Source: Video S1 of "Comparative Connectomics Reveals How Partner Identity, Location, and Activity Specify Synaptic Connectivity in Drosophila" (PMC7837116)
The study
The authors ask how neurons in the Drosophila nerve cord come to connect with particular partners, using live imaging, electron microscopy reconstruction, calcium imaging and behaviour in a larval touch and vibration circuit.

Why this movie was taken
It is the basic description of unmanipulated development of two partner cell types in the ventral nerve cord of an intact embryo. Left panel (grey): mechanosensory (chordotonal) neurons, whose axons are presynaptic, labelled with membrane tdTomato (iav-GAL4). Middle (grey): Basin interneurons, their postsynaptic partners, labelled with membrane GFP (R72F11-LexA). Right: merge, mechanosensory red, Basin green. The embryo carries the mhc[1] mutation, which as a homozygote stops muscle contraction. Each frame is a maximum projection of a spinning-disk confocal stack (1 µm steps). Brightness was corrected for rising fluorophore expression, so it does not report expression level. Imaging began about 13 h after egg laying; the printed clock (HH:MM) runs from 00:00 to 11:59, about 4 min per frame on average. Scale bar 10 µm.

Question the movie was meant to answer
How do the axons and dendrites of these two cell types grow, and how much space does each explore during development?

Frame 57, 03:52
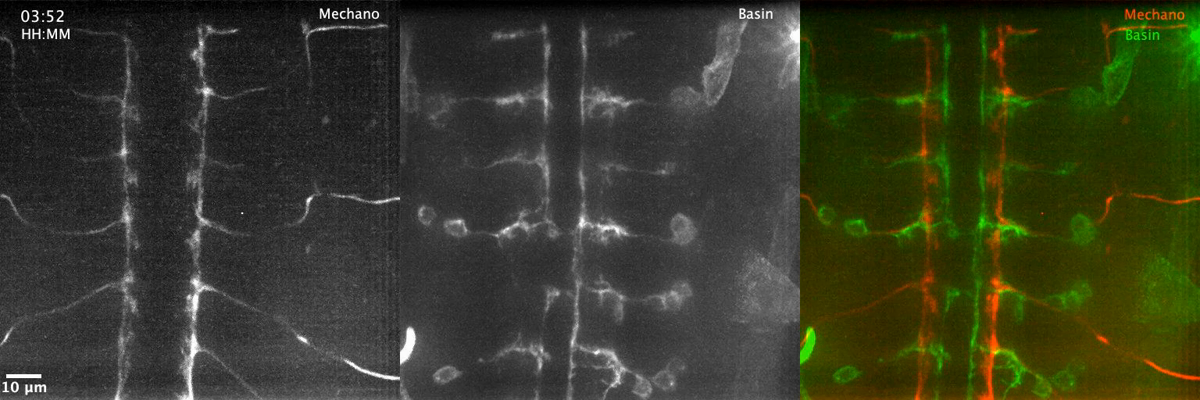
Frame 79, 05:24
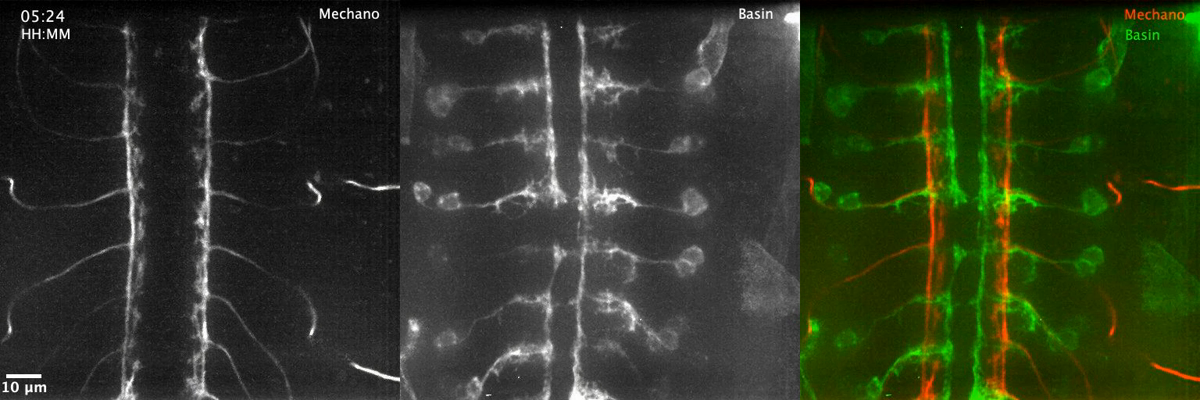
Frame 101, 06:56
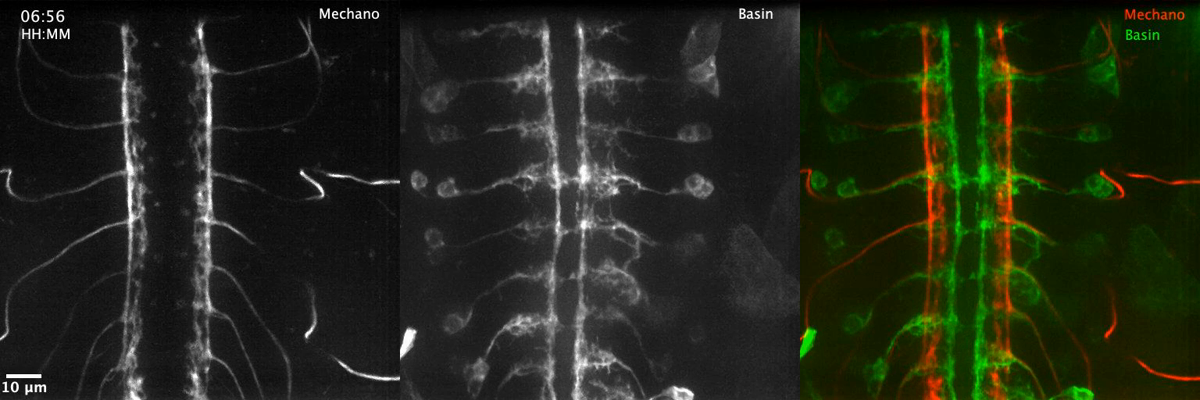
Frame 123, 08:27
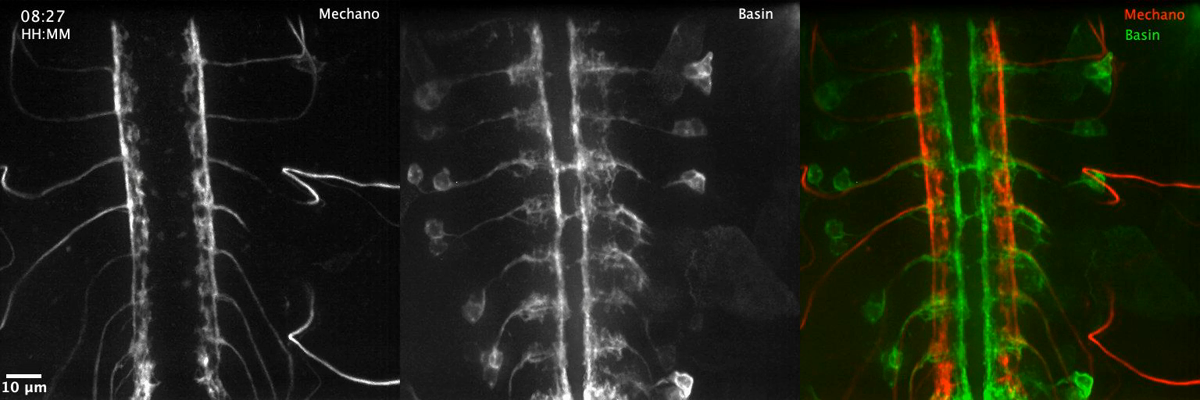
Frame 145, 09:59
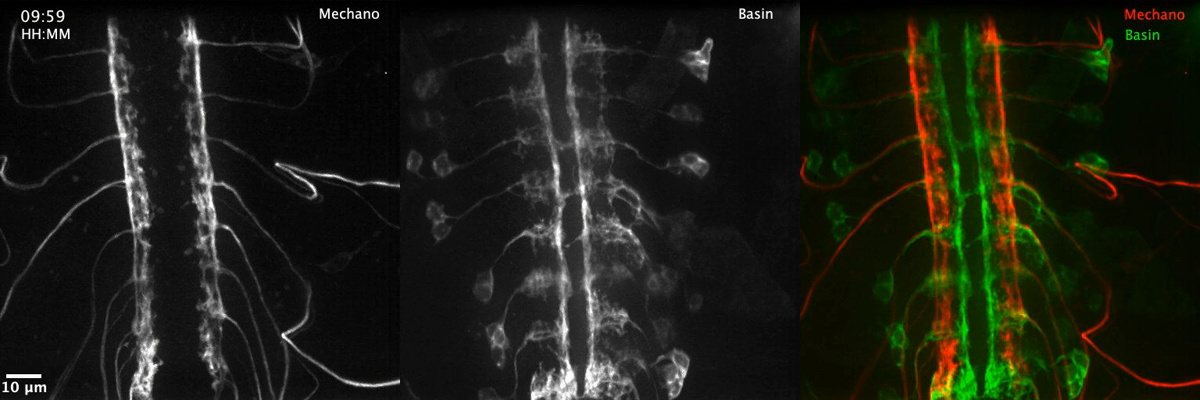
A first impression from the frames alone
The two clearest Basin midline links flank the tract gap that closed last. Seen: from about 03:52 the stalled end of one Basin tract curves toward the midline instead of running straight. A link to the opposite tract appears at that level from about 06:00, and another at the level just across the gap by about 06:50–07:40. Segments nearer the head, where the tract was already continuous, show no comparable link. Inference: axons delayed along the tract may have grown across the midline, or the links may be normal commissural branches that show best here. If the first is right, a local delay reroutes growth, which the background does not predict.

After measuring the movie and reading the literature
Midline links are probably ordinary Basin branches
In one fly embryo, two clear bridges of Basin neurons cross the midline beside the last tract gap to close, but bridging signal came before closure, and the paper's drawings of Basins in other larvae show similar short branches, so rerouting by delay is untested and not needed.

What cannot be tested comes first: this is one embryo and one movie, with no other movies, no z-stacks and no single-cell label. The cell behind each link, and any causal effect of delay, are untested.

Basin neurons send a process toward the midline, where each axon turns to run along the cord, forming a left and a right tract. In this embryo the left tract between levels L3 and L4 stayed empty until about frame 96. The first reader saw the two clearest midline bridges at exactly those levels and suggested that delayed axons had been rerouted.

The bridges are real at 2 of 7 scored levels. L3 peaked at 0.66 of tract brightness and L4 stayed at 0.13-0.41, against a null maximum of 0.142. L1, L2 and L7 had none. L5 and L6 are marginal by measurement, though visible at high gain.

Timing is mostly against rerouting after a failed extension. L4 signal was already strong at frames 41-58, and L3 exceeded the null by frames 47-58, well before closure. But timing is not decisive: the left L3 tip was then stalled and bending inward, and the L3 link doubled at frames 77-94, as the gap closed. Early values are also low-contrast and depend on the fitted tract position.

Comparison between gaps is mixed. Three intervals closed late. L3-L4 left and L4-L5 left are flanked by two clear links and one marginal link, as the reader would predict; L1-L2 right has none at either end, but it closed earlier (frame 70-81) and is an imperfect control. Which gap is last depends on threshold.

The paper offers an ordinary explanation. Of 12 single Basins I viewed, about 4 have a branch past the midline and a few more reach it, while the axon stays ipsilateral. Crossing fibres lie among dendrites in mechano>FraRobo, whereas axon panels are ipsilateral. Both third-instar cords show rungs. Figure 2B shows the links in this embryo, without comment. The 12 cells come from manipulated larvae, and at least 5 do not clearly reach the midline; wild-type evidence is limited to pooled arbors that come close to the midline, with apparent crossing strands, and one larval cord.

I therefore infer, at about 75%, that the embryonic links are ordinary medial Basin branches. Why L1 and L2 lack them is unexplained. The nearest opened paper is the source itself; stalled tracts with midline crossing are known in guidance mutants (PMC5031454) and contralateral dendrites in motorneurons (PMC2736389). What is left as new is one co-location in one embryo, too little to support a rerouting claim. Scoring several embryos with sparse Basin labelling would settle it.

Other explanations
(1) Delay reroutes tract axons across the midline (about 10%). For: L3 and L4 flank the latest left gap; L3-L5 flank the two late left gaps; the left L3 end curves inward while stalled, which is also when bridging signal begins, so an axon turning medially during the stall is not excluded by timing alone; L3 strengthens around closure. Against: L4 was already 0.34-0.41 about 3 h before closure; 1 of 3 late gaps gave no link; the tract closed and the links persisted; EM axons stay ipsilateral (in other animals). 
(2) Shared cause, or early medial branching delaying the tract (about 8%). For: bridging precedes closure. Against: one late region, one embryo; no test. 
(3) Projection overlap or out-of-focus light (about 4%). For: maximum projection; L6 is broad and faint. Against: L3 and L4 are sharp, move with their segments and exceed the null maximum for most of the movie. 
(4) Off-target driver cells or mhc/CyO background (about 3%). Not testable here.

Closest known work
PMC7837116 (source, opened): nearest. Same cells; figures and atlas show Basin branches to or across the midline. What is left as new is only the co-location of links with late-closing tract in one embryo, which it does not discuss. 
PMC5031454 (opened, passages): slit, Dscam1 and robo1 mutants have stalled longitudinal tracts and axons wandering across the midline; same pair of defects, but genetic and in Fas2 tracts, not an unmanipulated delay in Basins. 
PMC2736389 (opened, passages): embryonic motorneurons can have contralateral dendritic subtrees; same kind of branch, other cell type. 
PMC5662290 (opened, passages): names Basin-2 (A09a) and Basin-4 (A09c); passages read do not describe Basin midline branches. 
PMC6499537 (search abstract only): A08a dendrite domains; a different question.

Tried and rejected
Free-path tract tracing jumped between tracts and made false bands, rejected. A global-baseline bridge index was biased by a head-to-tail background gradient; replaced by a local baseline and empirical null. Ranked closure of every tract interval to test the delay idea: mixed, since L3-L5 flank late left gaps but L1-L2 right has no link. Could not be run: repeat across embryos, z-stacks, cell identity, induced delay. Literature searches found no paper on Basin midline links, in open titles and abstracts only.

